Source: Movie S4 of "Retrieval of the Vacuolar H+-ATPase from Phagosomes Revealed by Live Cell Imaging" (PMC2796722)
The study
The authors film living Dictyostelium discoideum amoebae (strain AX2-214) taking up and processing particles, using fluorescent markers for the V-ATPase, actin and phosphoinositides, to follow membrane traffic along the endocytic pathway.

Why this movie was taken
It is part of testing GFP-2FYVE as a probe in Dictyostelium. The cell expresses GFP-2FYVE (green), which binds the lipid PI(3)P, a marker of early endosomes in mammalian cells, and mRFP-LimEΔ (red), a probe for filamentous actin. It was mixed with E. coli carrying a low level of a red cytoplasmic marker, so bacteria are also red. Single two-colour panel, Zeiss LSM510 confocal, 63x objective, cells under a thin agarose layer. The stated default interval on this microscope is 3.9 s; whether it applies to this movie is not confirmed. No clock or scale bar is visible in the two frames seen.

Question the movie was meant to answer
Where and when do the actin and PI(3)P probes appear in relation to bacterial uptake, and how do any labelled compartments behave over time?

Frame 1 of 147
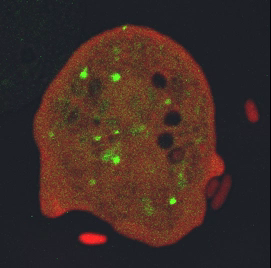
This Dictyostelium amoeba hunts bacteria, and it is pressed flat under agarose so that one optical section takes in most of the cell. In this species, bacterial contact triggers Arp2/3-driven actin assembly, which pushes a cup of membrane around the prey. After closure the actin coat disassembles and the phagosome matures, acquiring V-ATPase and acidifying. In mammalian cells, the kinase Vps34 makes PI(3)P on new phagosomes, recruiting FYVE-domain proteins that direct fusion. The experiment asks whether GFP-2FYVE reports a similar step here, and whether it arrives before or after LimEΔ leaves.

For now the cell is at the contact stage. LimEΔ lines the cortex and is concentrated in a blunt protrusion beside two bacteria, the nearer of which sits in a notch of the cell surface. This could be the start of a cup, but one frame cannot separate it from an ordinary pseudopod, and neither bacterium has a PI(3)P signal around it. GFP-2FYVE already marks bright spots and fainter clusters deep in the cytoplasm, probably small endosomes from earlier uptake. Several round vacuoles exclude both probes and lack a clear PI(3)P rim, so they may be older endocytic compartments or contractile vacuole bladders. One has faint mRFP-channel content, perhaps a bacterium eaten earlier.

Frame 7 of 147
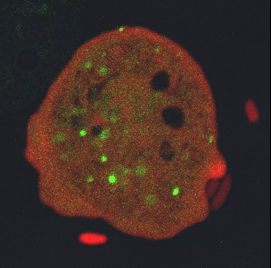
The amoeba is reshaping its edge and building up actin at the prey without completing an uptake. Between frames 3 and 4 an actin-rich sheet fills the concave margin facing the isolated bacterium, but its LimEΔ enrichment then fades; by frame 6 a new bulge with LimEΔ forms on the flank away from the paired bacteria. Both are probably exploratory pseudopods. The knob beside the paired bacteria gains actin and becomes more compact, its LimEΔ peaking at frame 6 at nearly twice the starting enrichment. It does not extend around them, so a productive cup remains unproven.

Inside, the brightest PI(3)P compartments travel through the cytoplasm and others cluster briefly around a small vacuole. That suggests motile endosomes, probably moved along microtubules, and the signal is unrelated to this contact. Of two adjacent dark vacuoles, one shrinks and disappears by frame 4 while its neighbour enlarges, consistent with fusion or fluid transfer, though departure from the optical plane is possible. Lacking PI(3)P rims and swelling, these vacuoles could be contractile vacuole bladders.

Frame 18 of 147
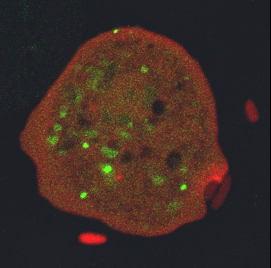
The amoeba lets its first actin structure at the paired bacteria decay, then builds another. LimEΔ drains from the knob by frames 11–16, so F-actin there disassembles without enclosing prey. By frame 18 a bright LimEΔ band lies against the near ends of the bacteria, suggesting renewed, contact-guided assembly and perhaps a fresh cup attempt. The nearer bacterium remains in its notch, the other outside, and neither has a PI(3)P coat.

The two darkest vacuoles now look more like contractile vacuole bladders: one shrinks away between frames 9 and 13 while its neighbour enlarges, then that neighbour collapses after frame 14 as a bladder reappears near the first site. Focus drift alone would hardly produce this alternation. The paler vacuole with mRFP-channel content persists, which fits an endocytic compartment better.

Bright PI(3)P endosomes converge near frames 9–11 into a larger body, through docking or fusion, and an elongated, fainter PI(3)P cluster later joins it. A small mRFP-channel spot appears beside this body by frame 16, possibly endosomal actin or bacterial residue.

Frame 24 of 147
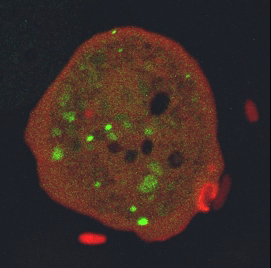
The cell has now turned contact into a genuine phagocytic cup. LimEΔ spreads from the near end of the notched bacterium along its inward side, then curves around both ends by frame 24. This progressive extension fits Arp2/3-driven assembly guided by adhesion. The outward side still looks open and the second bacterium remains outside, so closure is unproven. No GFP-2FYVE coats the cup, so here actin assembles without detectable PI(3)P.

Nearby, the margin bulges abruptly at frame 19, leaving a LimEΔ arc along the former cortex that fades by about frame 21. That is typical of a bleb: pressure probably tears membrane from its cortex, which then disassembles.

Inside, diffuse PI(3)P clusters gather into a larger irregular body, while a bright endosome reaches the cell edge by frame 23. The small mRFP-channel spot stayed put as PI(3)P endosomes moved past, so it was probably not attached to them. The upper dark vacuole swells steadily, as expected for a filling contractile vacuole bladder.

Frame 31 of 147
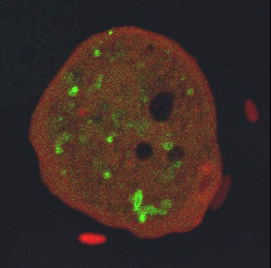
The amoeba appears to complete its uptake. By frames 25–26 LimEΔ forms a closed ring around the prey space, now inside the cell, while the second bacterium stays outside. This fits cup closure, although one optical section cannot prove membrane scission. The coat becomes patchy and diffuse from frame 27 and about three quarters of its LimEΔ enrichment is gone by frame 31, which leaves a dim compartment flanked by weak LimEΔ. Actin is therefore disassembling within about six frames, roughly 25 s if the default interval applies. A bacterium-shaped void in the GFP-2FYVE-filled cytoplasm marks the phagosome, and no PI(3)P rim surrounds it yet, so any GFP-2FYVE arrival must come after most actin has left. A brief LimEΔ band facing the remaining bacterium at frames 27–29 also fades, probably an abortive second attempt.

Elsewhere, the irregular PI(3)P body stretches into a tubule with a rounded head, moves toward the cell edge and meets the bright endosome there, forming a branched cluster, perhaps through fusion and motor pulling. Two dark vacuoles touch at frame 26, merge and round up, as expected for contractile vacuole bladders.

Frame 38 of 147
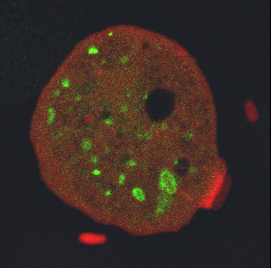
The new phagosome enters a PI(3)P-positive stage as the cell starts on the second bacterium. The bacterium-shaped void moves inward through frame 32, and a faint, complete GFP-2FYVE outline surrounds it at frame 34, where LimEΔ has almost gone; it becomes a distinct oval by frames 36–38. This puts PI(3)P about nine frames after apparent closure, roughly 35 s at the default interval. In other Dictyostelium work, yeast phagosomes gain an even ring of this probe within 60 s of engulfment [PMC13143211]. A small PI(3)P endosome already touches the inner pole at frame 34, and part of the branched cluster joins by frame 36. Local Vps34 activity probably labels the whole outline, but delivery by fusion cannot be excluded.

A thin LimEΔ streak appears on the oval's outer side at frame 35, where none was concentrated at frames 33–34. It is therefore probably newly assembled actin rather than leftover coat.

At the remaining bacterium, LimEΔ rises from a spot to a broad, intense band along the inward side, likely a new cup, with no PI(3)P. Meanwhile one dark vacuole collapses by frame 33, supporting contractile vacuole discharge.

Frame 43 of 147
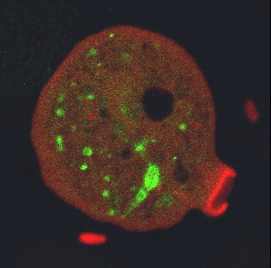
The new phagosome is building up PI(3)P while a second, PI(3)P-free cup forms a short distance away. The GFP-2FYVE rim brightens steadily through frame 42 as the oval moves inward, reaching about three times its frame 36 signal, consistent with continuing Vps34 activity. The dim cluster that touched it at frame 36 separates by frames 39–40, so that contact was probably docking rather than full fusion and cannot explain the brightening. A different PI(3)P endosome approaches from frame 41 and touches the phagosome at frame 43, trailing a tubule toward the cell edge; content mixing is unproven. The LimEΔ streak stays behind as the phagosome moves, which weakens the idea that it propels it.

At the cup, the flat LimEΔ band becomes concave against the dim bacterium. From frame 41 one lip curls around the end of the bacterium while the other advances less, leaving the outer side open. Side by side, the two sites support actin at engulfment and PI(3)P only after internalisation.

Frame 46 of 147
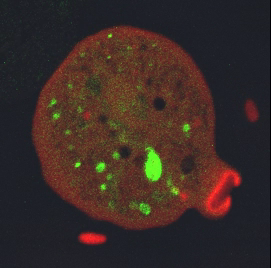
The phagosome is becoming the most PI(3)P-rich compartment in the cell. GFP-2FYVE intensifies until rim and lumen can no longer be separated, because the detector saturates. The endosome touching it at frame 43 detaches by frame 44 and retreats toward the cell edge, so that contact was transient. Another PI(3)P cluster then meets the opposite pole, which tapers toward it by frame 45 and carries a short hooked tubule at frame 46. A small endosome beside the phagosome at frame 45 is gone one frame later. Fusion probably adds membrane alongside continuing Vps34 activity, though delivery is unproven and the tubule could instead be recycling.

At the second bacterium, the lagging cup lip now curls inward too, narrowing the outer opening, still with LimEΔ and no PI(3)P. The LimEΔ streak between the cup and the first phagosome flares into a bright spot at frames 44–46, which indicates fresh actin assembly there, and a small PI(3)P endosome meets it at frame 46.

The large dark vacuole holds its size through frame 45, then shrinks to under half its diameter in one frame, strongly suggesting contractile vacuole discharge.

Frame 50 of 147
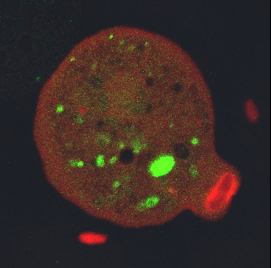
The second cup now appears to close around its bacterium. LimEΔ-rich lips narrow the outward opening to a notch by frame 48, and by frame 49 actin forms a continuous ring. Arp2/3-driven extension probably brings the rims together for membrane fusion, though one optical section cannot prove scission. At frame 50 the ring keeps its actin and has no PI(3)P rim, as the first phagosome did just after closure, so this is a second test of that order.

The first phagosome stays intensely PI(3)P-positive. Its hooked tubule is gone by frame 47, too briefly seen to tell recycling from fusion, and the body then swings to a new orientation by frame 48, perhaps pulled by microtubule motors. The LimEΔ spot behind it falls to about half its brightness by frame 48 but persists and shifts inward, so actin there is turning over rather than simply vanishing.

A dark vacuole in the upper cytoplasm shrinks abruptly between frames 48 and 49 while another beside the phagosome enlarges slightly, again suggesting contractile vacuole cycling, although focus drift is possible.

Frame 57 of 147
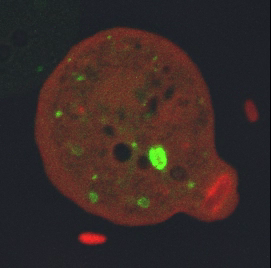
The second phagosome is now shedding its actin coat. LimEΔ stays strong around the bacterium through frame 54, then falls by more than half by frame 57, especially on the outward side, leaving an uneven inner patch and a dim outline. The coat thus outlasts closure by several frames more than at the first uptake. Cytoplasm now separates the outer side from the cell margin, which supports internalisation. Coat disassembly probably reflects Arp2/3 activity ending while existing filaments turn over. There is still no PI(3)P rim. A small PI(3)P endosome travels toward this phagosome by frame 52 and lingers nearby, dimming, without visible fusion.

The first phagosome keeps turning, and a mottled interior emerges from its saturated signal from frame 55. Diffuse GFP-2FYVE, small endosomes and image noise all drop together at frames 52–57, so an imaging change probably contributes and a loss of PI(3)P cannot yet be read from this. Diffuse LimEΔ barely changes, so the coat loss is real.

The dark central vacuole enlarges and another appears beside it, consistent with contractile vacuole filling. The LimEΔ spot behind the first phagosome fades at frames 56–57.

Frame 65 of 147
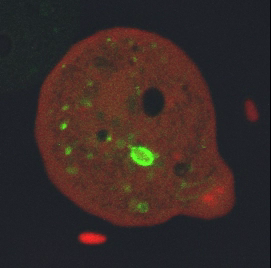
The second phagosome now gains PI(3)P, repeating the first one's sequence. Its LimEΔ coat fades to a faint outline by frame 62, then a dim, elongated GFP-2FYVE contour surrounds the bacterium at frames 63–64 and is clearer at frame 65. That is about 14 frames after apparent closure, later than at the first uptake. The actin coat also lasted longer here, so PI(3)P onset may follow coat loss more closely than closure. Local Vps34 activity is the likely source; the nearby PI(3)P endosome is lost from view after frame 60, without visible fusion, although small PI(3)P dots sit at the ends of the new contour.

LimEΔ brightens again at frame 63 as patches on the phagosome's outer side. As at the first uptake, new actin thus assembles behind the phagosome just as PI(3)P appears. A brief inward push is possible but unproven.

The first phagosome keeps turning; its rim and paler lumen are better resolved, with small PI(3)P projections at its poles, through docking or budding. The central dark vacuole shrinks away by frame 61 while upper ones coalesce and swell, fitting contractile vacuole discharge and filling.

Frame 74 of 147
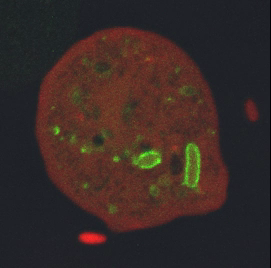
The second phagosome is rapidly building up PI(3)P as the first one's signal declines. Its GFP-2FYVE contour is complete by frame 67, then brightens fairly evenly around the whole membrane to frame 74. No large PI(3)P endosome is seen merging with it, so widespread Vps34 activity on the phagosome itself probably dominates, though small fusions could be missed. Over the same frames the first phagosome dims to a thinner rim. One rises while the other falls, so bleaching or general focus drift, which I raised earlier, cannot easily explain the loss; PI(3)P is probably being consumed or retrieved.

The outer LimEΔ patches fade mostly by frame 71, yet the second phagosome keeps turning to lie parallel to the cell edge. Actin may have given an early push, but motors or cytoplasmic flow probably continue the movement.

The large dark vacuole swells, then vanishes between frames 73 and 74, fitting contractile vacuole discharge. From frame 68 a small protrusion extends toward another bacterium, without a clear LimEΔ cup.

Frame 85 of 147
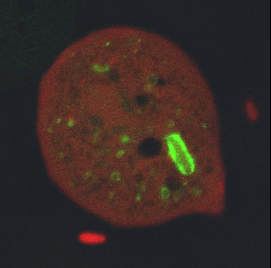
The second phagosome keeps accumulating PI(3)P as the first one drops out of view. GFP-2FYVE thickens around the second phagosome through frame 83, most strongly along its inward side, then the whole body tilts and shifts inward by frame 85. Vps34 activity probably continues, and the uneven thickening could include docked or fused endosomes. With no clear LimEΔ patch accompanying this turn, motors or cytoplasmic flow are likelier drivers than actin.

The first phagosome has small PI(3)P projections at one pole at frame 76, then appears smaller while moving away from the enlarging bladder. Its rim is still distinct at frame 81 but absent by frame 83. The earlier dimming fits PI(3)P loss with maturation, but this abrupt disappearance may be departure from the optical plane.

Two dark vacuoles beside it meet by frames 78–79 and form one large, round vacuole by frame 81, consistent with contractile vacuole bladders fusing and filling. The protrusion toward the remaining bacterium retracts without forming a cup.

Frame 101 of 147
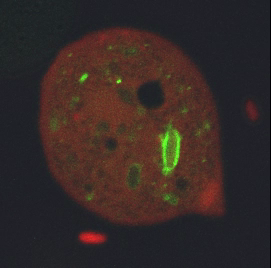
The second phagosome is passing its PI(3)P peak. Its GFP-2FYVE signal is highest at about frames 88–90, some 25 frames after labelling began, against about 13 in the first, then declines gradually to frame 101 as the rim thins around a clearer lumen. Diffuse GFP-2FYVE is steady over this period, so bleaching does not explain the fall. Small PI(3)P projections appear at one pole at frame 88, along the sides by frame 93 and at both poles by frame 101. Endosome docking or tubular retrieval could produce them; retrieval would help remove PI(3)P-rich membrane, alongside lipid turnover. The phagosome also keeps turning, without an obvious LimEΔ coat.

A prey-sized oval with a very weak PI(3)P rim emerges deeper in the cell at frames 88–91. It lies close to where the first phagosome was lost and is probably that phagosome returning to the optical plane, now more mature, although its identity was not tracked continuously.

The central bladder collapses by frame 90, while the upper one swells steadily and its small neighbour disappears by frame 96, probably by fusion. LimEΔ strengthens in the corner protrusion without prey contact, suggesting pseudopod-type actin assembly.

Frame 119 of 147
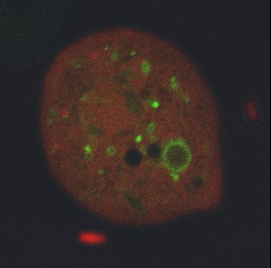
The second phagosome changes abruptly from a membrane tightly fitted to its bacterium into a loose, round vacuole. It is still a bright rod at frame 104. At frame 105 a second, PI(3)P-rimmed lobe bulges from its inward side, and within two frames about half of its GFP-2FYVE signal is gone, while small endosomes and outside bacteria keep their brightness. The lobe and rod become one angular contour by frame 107 and a near circle by frame 113. The circle is about twice as wide as the rod, and a sphere of that width would need more membrane and more volume, so turning end-on or wall collapse alone is not enough. Fusion with another vacuole, fluid entry, or both are likely. The mRFP-channel signal inside falls below that of the cytoplasm from about frame 108, as expected if bacterial contents are diluted or degraded.

The remaining PI(3)P is uneven, collecting at one pole at frame 110 and in a short bar at frame 113, probably a docked endosome or a retrieval tubule. The presumed first phagosome stays elongated and loses its faint rim, consistent with later maturation.

LimEΔ fades from the corner protrusion by frame 107. The large upper bladder vanishes between frames 109 and 110, while two others appear beside the phagosome and darken, fitting contractile vacuole discharge and refilling.

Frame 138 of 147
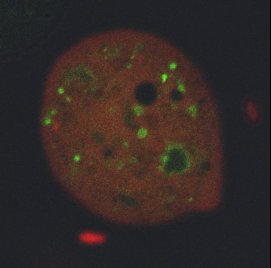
The second phagosome keeps losing PI(3)P after a short pause. Its GFP-2FYVE rim becomes more even and slightly brighter until about frame 123, then fades to less than half by frame 138, turning fuzzy and patchy as the round outline becomes angular. Bright PI(3)P spots sit on different sides at frames 129, 132 and 135, suggesting repeated endosome docking or retrieval by budding; fusion is not resolved. The lumen darkens steadily in the mRFP channel without the vacuole widening. Degradation of mRFP cargo could explain this, as could a vacuole growing taller and displacing out-of-plane cytoplasm. Labelling now spans about 75 frames, longer than the first phagosome's rim was clearly visible. It is still short compared with yeast phagosomes in other work, which kept this probe for at least 50 min [PMC13143211], so prey type or stage may set the duration.

Both dark bladders beside it vanish by frame 125, while one in the upper cytoplasm swells until about frame 135, consistent with contractile vacuole discharge and refilling. Elongated compartments elsewhere remain without clear PI(3)P rims, and no LimEΔ cup forms at the remaining bacteria.

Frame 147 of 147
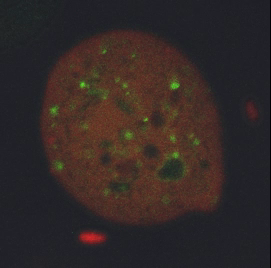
The second phagosome loses almost all its remaining PI(3)P. Its thick, patchy GFP-2FYVE rim thins by frame 141 and is weak by frames 143–145, while small endosomes elsewhere stay bright, which argues against general bleaching. Lipid turnover and membrane retrieval are both plausible. A PI(3)P endosome lies against one pole at frame 147, without visible fusion, and the vacuole tapers toward its opposite side.

Nearby, a round PI(3)P endosome meets a dimmer cluster at frame 139; the joined body becomes compact by frames 143–144, then breaks up, suggesting reversible docking or fusion followed by fission. The large dark vacuole shrinks at frame 139 and is gone by frame 141 as two others darken nearby, consistent with contractile vacuole discharge and refilling.

No LimEΔ cup forms at the remaining bacteria. Across both uptakes, actin accompanies engulfment, while PI(3)P appears after internalisation and later declines.

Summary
The amoeba engulfs two bacteria from the same site, one after the other. Each time it builds an actin cup, sheds the actin coat, then labels the internalised phagosome with PI(3)P. If the unconfirmed 3.9 s interval applies, the first cup appears to close at frames 25–26 (about 1.6 min). Most LimEΔ is gone by frame 31, and a GFP-2FYVE rim appears at frame 34 (2.1 min), is brightest near frame 47 (though saturated), clearly declines from about frame 67 and is lost from view at frame 83. The second cup closes at frame 49 (3.1 min), loses most actin by frames 58–60 and gains PI(3)P at frame 63 (4.0 min). Its label peaks around frames 88–90, then about halves within two frames at 105–106 (6.8 min) as the phagosome suddenly changes from a rod to a loose vacuole. After a pause it fades from about frame 123 and is very weak by frames 143–147 (9.5 min). Vps34 activity on the phagosome probably makes the lipid, while turnover and membrane retrieval probably remove it. Meanwhile PI(3)P-poor vacuoles swell and vanish repeatedly, probably as contractile vacuole bladders.

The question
The movie answers the order of events clearly, but timing and mechanism only partly. LimEΔ marks the cup and newly closed phagosome without PI(3)P (frames 24–27 and 49–54). GFP-2FYVE appears only after most actin has left, about 9 frames after closure in the first uptake and 14 in the second, where the coat also lasted longer. A macropinosome filmed in the same study shows the same order. The label later declines while diffuse GFP-2FYVE stays steady from frame 57, so bleaching does not explain it; an imaging change at frames 52–57 makes brightness before and after hard to compare. PI(3)P endosomes move, touch and separate throughout. The movie gives only two uptakes in one cell and one optical plane, so scission, endosome fusion and the first phagosome's fate after frame 83 remain unproven.

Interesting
1. The second phagosome switches from a tight rod to a round vacuole about twice as wide (frames 104–114). The switch starts with a second lobe and a sudden loss of about half its PI(3)P signal at frames 105–106. A sphere of that width needs extra membrane and volume, so fusion with another vacuole is my leading guess; fluid entry and failure of the bacterial wall could add to it. I am confident of the change, not its cause. Z-stacks with a fluid-phase dye, and indigestible rod-shaped particles, would test it.

2. New LimEΔ patches appear at the outer side of each phagosome within about one frame of PI(3)P onset (frames 34–35 and 63), after the coat has faded there. I am fairly confident this is fresh assembly. An inward push is less certain, because the first streak was left behind and flared there at frames 44–46, and the second phagosome kept turning after its patches faded. Faster imaging with an Arp2/3 marker and acute inhibition would help.

3. PI(3)P endosomes touch the first phagosome and leave (frames 36–44), and both phagosomes carry small PI(3)P projections. These could reflect brief docking, partial fusion or retrieval. In other Dictyostelium work the probe forms a smooth ring on yeast phagosomes, lasting at least 50 min, while Rab7 vesicles cluster and appear to fuse [PMC13143211]; here it declines within minutes. Preloading endosomes with dextran and imaging its transfer, with and without a Vps34 inhibitor, would separate local synthesis from delivery.

